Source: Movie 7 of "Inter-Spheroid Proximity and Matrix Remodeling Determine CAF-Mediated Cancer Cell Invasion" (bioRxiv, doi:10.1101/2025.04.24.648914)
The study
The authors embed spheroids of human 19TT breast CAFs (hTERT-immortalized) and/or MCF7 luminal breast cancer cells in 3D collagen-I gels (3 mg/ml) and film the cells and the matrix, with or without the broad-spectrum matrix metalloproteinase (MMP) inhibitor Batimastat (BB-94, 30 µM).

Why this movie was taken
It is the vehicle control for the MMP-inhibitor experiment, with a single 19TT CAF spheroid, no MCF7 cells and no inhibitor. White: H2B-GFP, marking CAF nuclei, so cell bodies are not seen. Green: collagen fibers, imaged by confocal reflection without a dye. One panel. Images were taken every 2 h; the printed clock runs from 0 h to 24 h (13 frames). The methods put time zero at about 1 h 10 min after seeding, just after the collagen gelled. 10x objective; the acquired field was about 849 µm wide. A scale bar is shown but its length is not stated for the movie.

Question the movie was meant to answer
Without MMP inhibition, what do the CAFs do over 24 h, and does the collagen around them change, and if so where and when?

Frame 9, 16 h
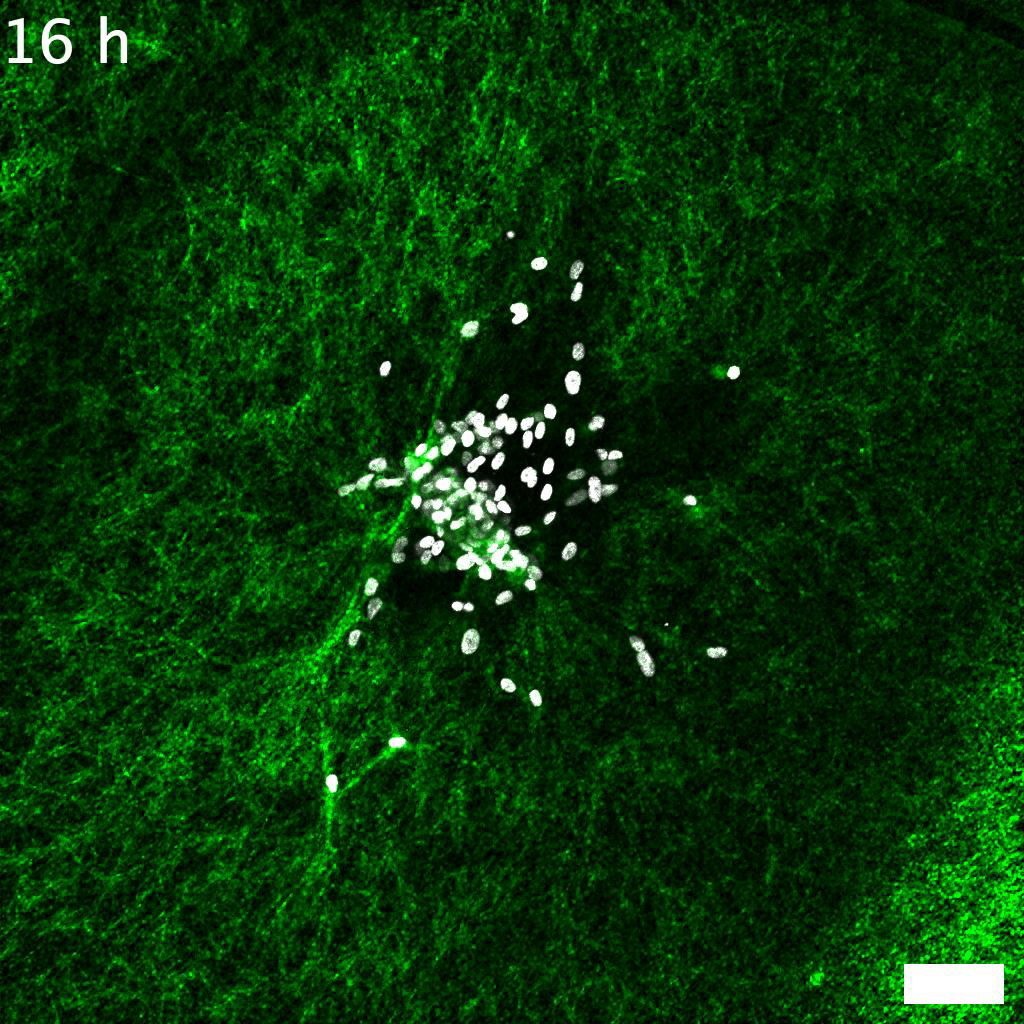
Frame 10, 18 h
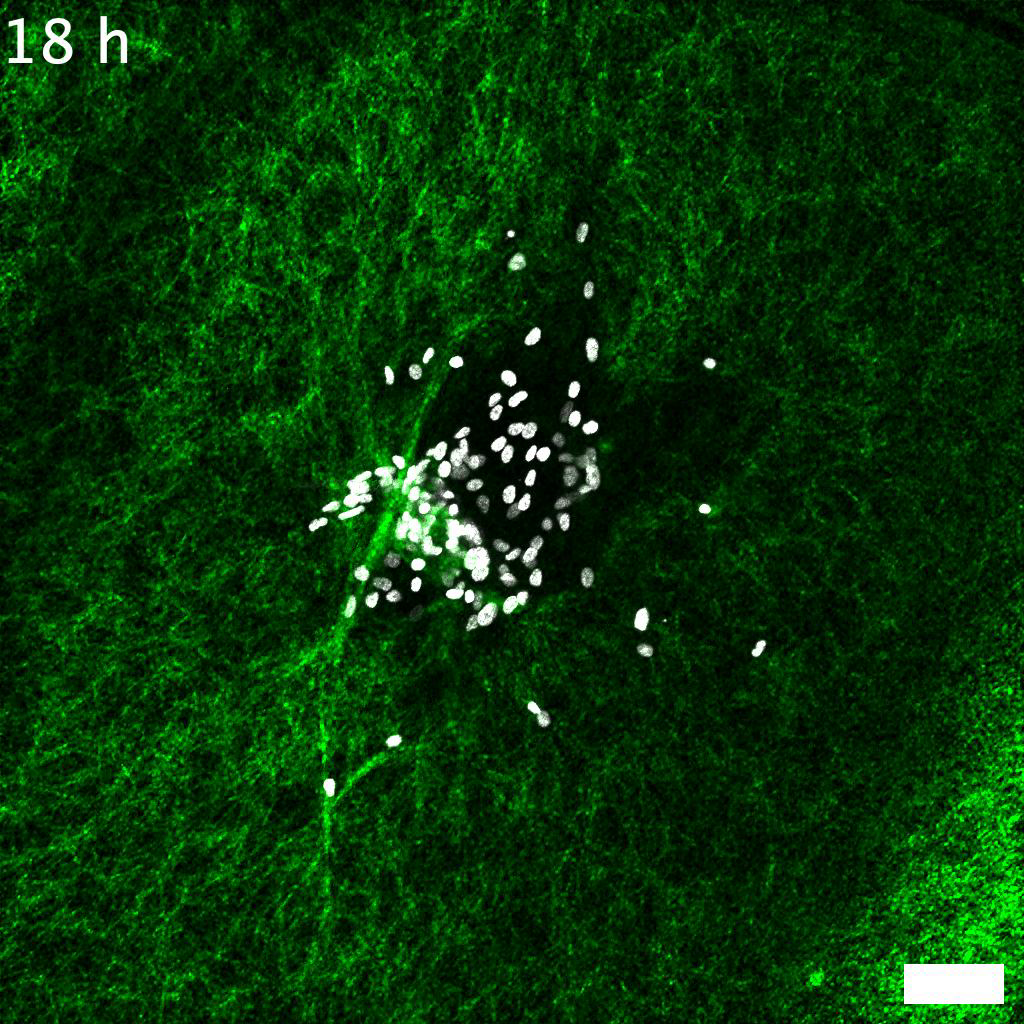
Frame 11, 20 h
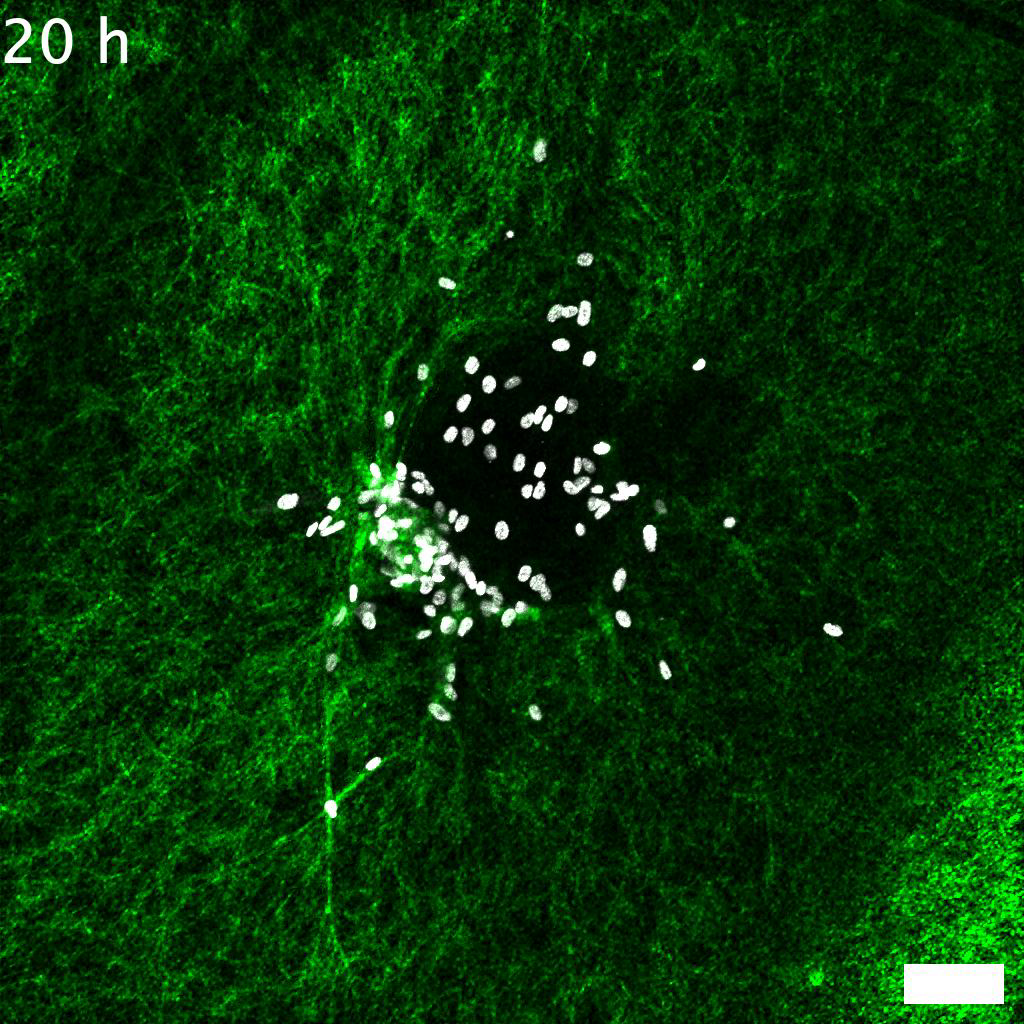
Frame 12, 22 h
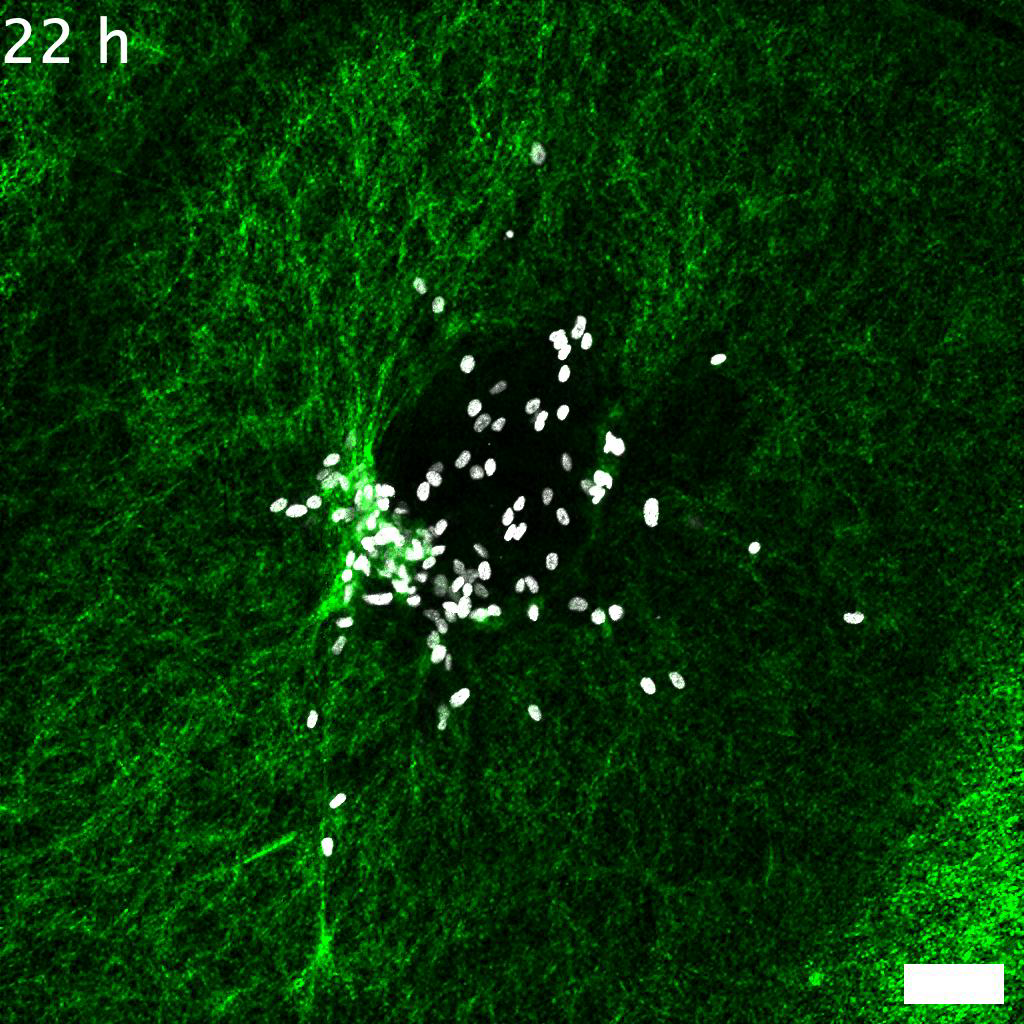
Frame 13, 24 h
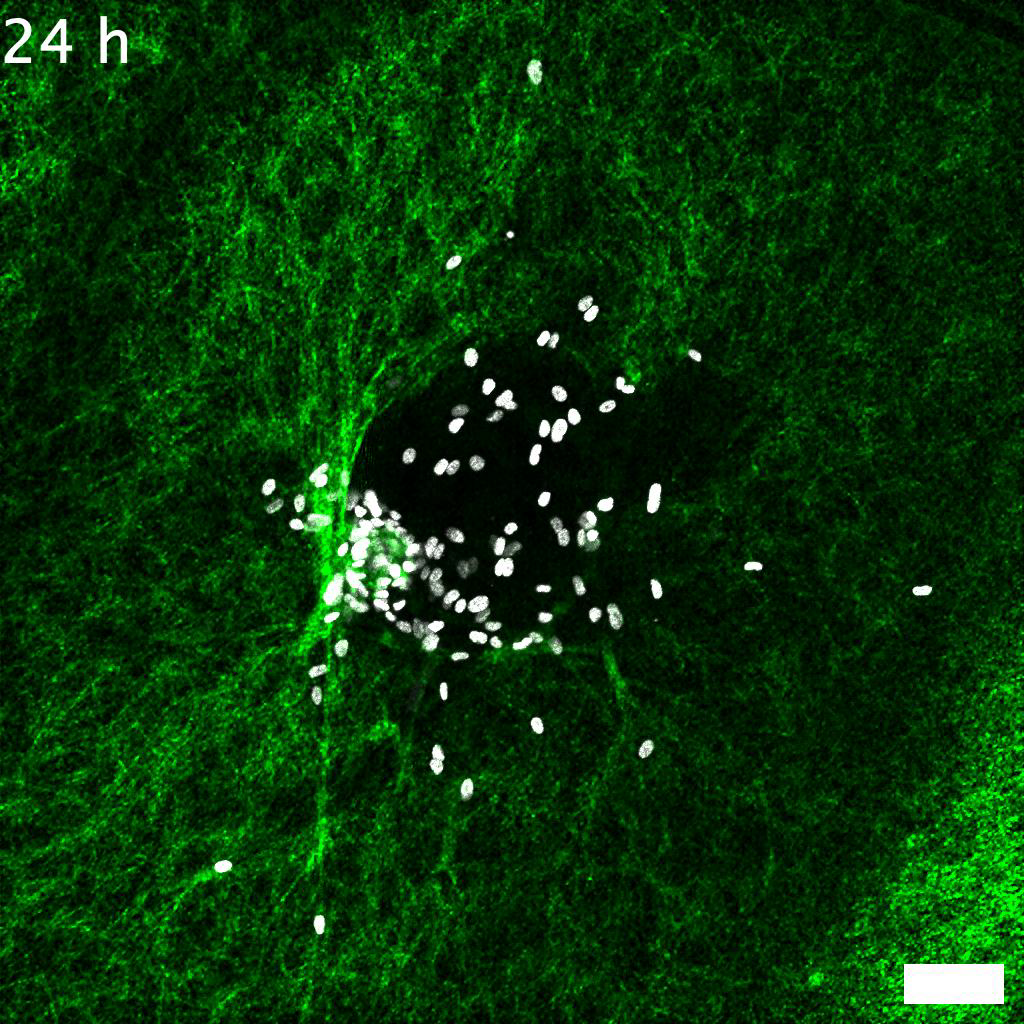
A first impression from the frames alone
Many CAFs stay dispersed inside a space that looks empty of collagen. Frames: dozens of nuclei remain spread through the cavity from 18 to 24 h and neither collapse onto the walls nor all rejoin the knot. Established knowledge: reflection misses steeply oriented fibers and does not show fibronectin or cell bodies. Inference: the cells may form a cell-cell net or a cell-made fibronectin scaffold, or spread on a surface at another depth. If they form a net, the cavity is a tissue under tension instead of a fluid hole.

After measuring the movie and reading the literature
Cells over a collagen hole; depth unknown
Fibroblast nuclei do overlie a growing dark hole in the collagen image, but whether the cells are at the hole's depth is untested, and at one earlier time the paper's figure pairs the same collagen with partly different nuclei.

The deciding test could not be run: no z-stack at 18-24 h is supplied, so whether these fibroblasts are at the depth of the hole is untested.

Fibroblasts need something to pull on. If dozens hung in a hole they had dug in collagen, they would have to hold each other or their own matrix. In the flat image nuclei do overlie the hole. From 18 to 24 h the collagen-poor area grows from about 12,600 to 32,600 um2 and holds 23 of 90 to 34 of 104 detected nuclei. They are not steadily nearer the wall than chance, and spacing is within the random range in 4 of 4 frames. Shared motion passes in 0 of 4 intervals, though the last is close (0.24 against 0.26); with 2 h frames and no positive control, this cannot exclude a net.

Loss or displacement of collagen from that plane is likely: the rim is compacted and curved, and 3 of 3 other uninhibited movies opened show dark areas with some nuclei over them, by eye. Batimastat Movie 6 has no single large void, but its smaller dark areas also grow. The paper plots a rising void fraction only without inhibitor.

There is a reason to doubt depth. At 10 h, the only time compared closely with an independent image, Fig. 4A and movie frame 6 show matching collagen, but 10 of 23 hand-picked movie nuclei outside the core were not found in the figure, and four chain nuclei bright in the figure are dimmer in the movie. The movie's white channel may therefore be a projection or another slice; the stack has 20 um steps and collagen was analysed in one plane. Evidence against extending this: at 10 h the void was tiny, with 1 nucleus in it, only about 1 of the 10 unmatched nuclei lies in clearly dark collagen, contrast differs, and at 24 h figure and movie agree.

My best guess, about 60%, is that a good part of the nuclei drawn over the void lie on its floor or roof. A suspended net or fibronectin scaffold is possible (about 12%) and has no positive evidence; bodies, actin and fibronectin are unlabelled. Faint bands in Movie 3's void hint at a nearby surface, without proof.

The sight itself is in Fig. 4A of the paper. What remains is a caution, from one time point, on reading cell depth from this composite, and an open question that the original stack, with actin and fibronectin stain, would settle.

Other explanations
(1) Cells really at the void's depth, joined in a net or on cell-made matrix, about 15%. For: they stay spread; neighbour cosine at 22-24 h is near its threshold. Against: 0 of 4 intervals pass for shared motion, random-like spacing; bodies and fibronectin unlabelled. (2) Cells on a planar glass or gel surface exposed by the void, about 15%: faint smooth bands in Movie 3's void could be interference; none clear in Movie 7, height above glass unknown. It overlaps the best guess. (3) Collagen present but missed by reflection, about 10%: inside signal is low, not zero. Against: compacted curved rim and no rise of void fraction with Batimastat (Fig. 4E). Untested without dyed collagen.

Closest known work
Nearest opened: the source preprint 10.1101/2025.04.24.648914 (opened in part; same nuclei and void in Fig. 4A; no statement on support or depth found). PMC13639091 (opened, passages around void and degradation words): fibroblast spheroids in collagen by reflection, MMP-dependent expansion, wild-type cells move into laser-cut microtracks; no cells in a self-made void in those passages. PMC6342997 and PMC9936192 were not opened (search openings only). Left as new: only the untested question of what holds the cells, and the 10 h figure-movie mismatch.

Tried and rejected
Pull to the wall (no steady difference), regular spacing (random-like), shared motion (0 of 4 intervals, weak, no positive control), reflection halo around nuclei (green flat at about 8-10 with distance), depth from sharpness (saturated, uninformative), spheroid shadow in collagen at 0 h (inconclusive, GFP bleeds into green). Batimastat comparison of dark area is confounded by display contrast and spheroid gaps: at the 0.45 cutoff Movie 6 rises from 2,205 to 18,951 um2 against 0 to 35,950 in Movie 7; largest patch 8,050 against 34,798. Four searches found no matching report; that is not proof of absence.

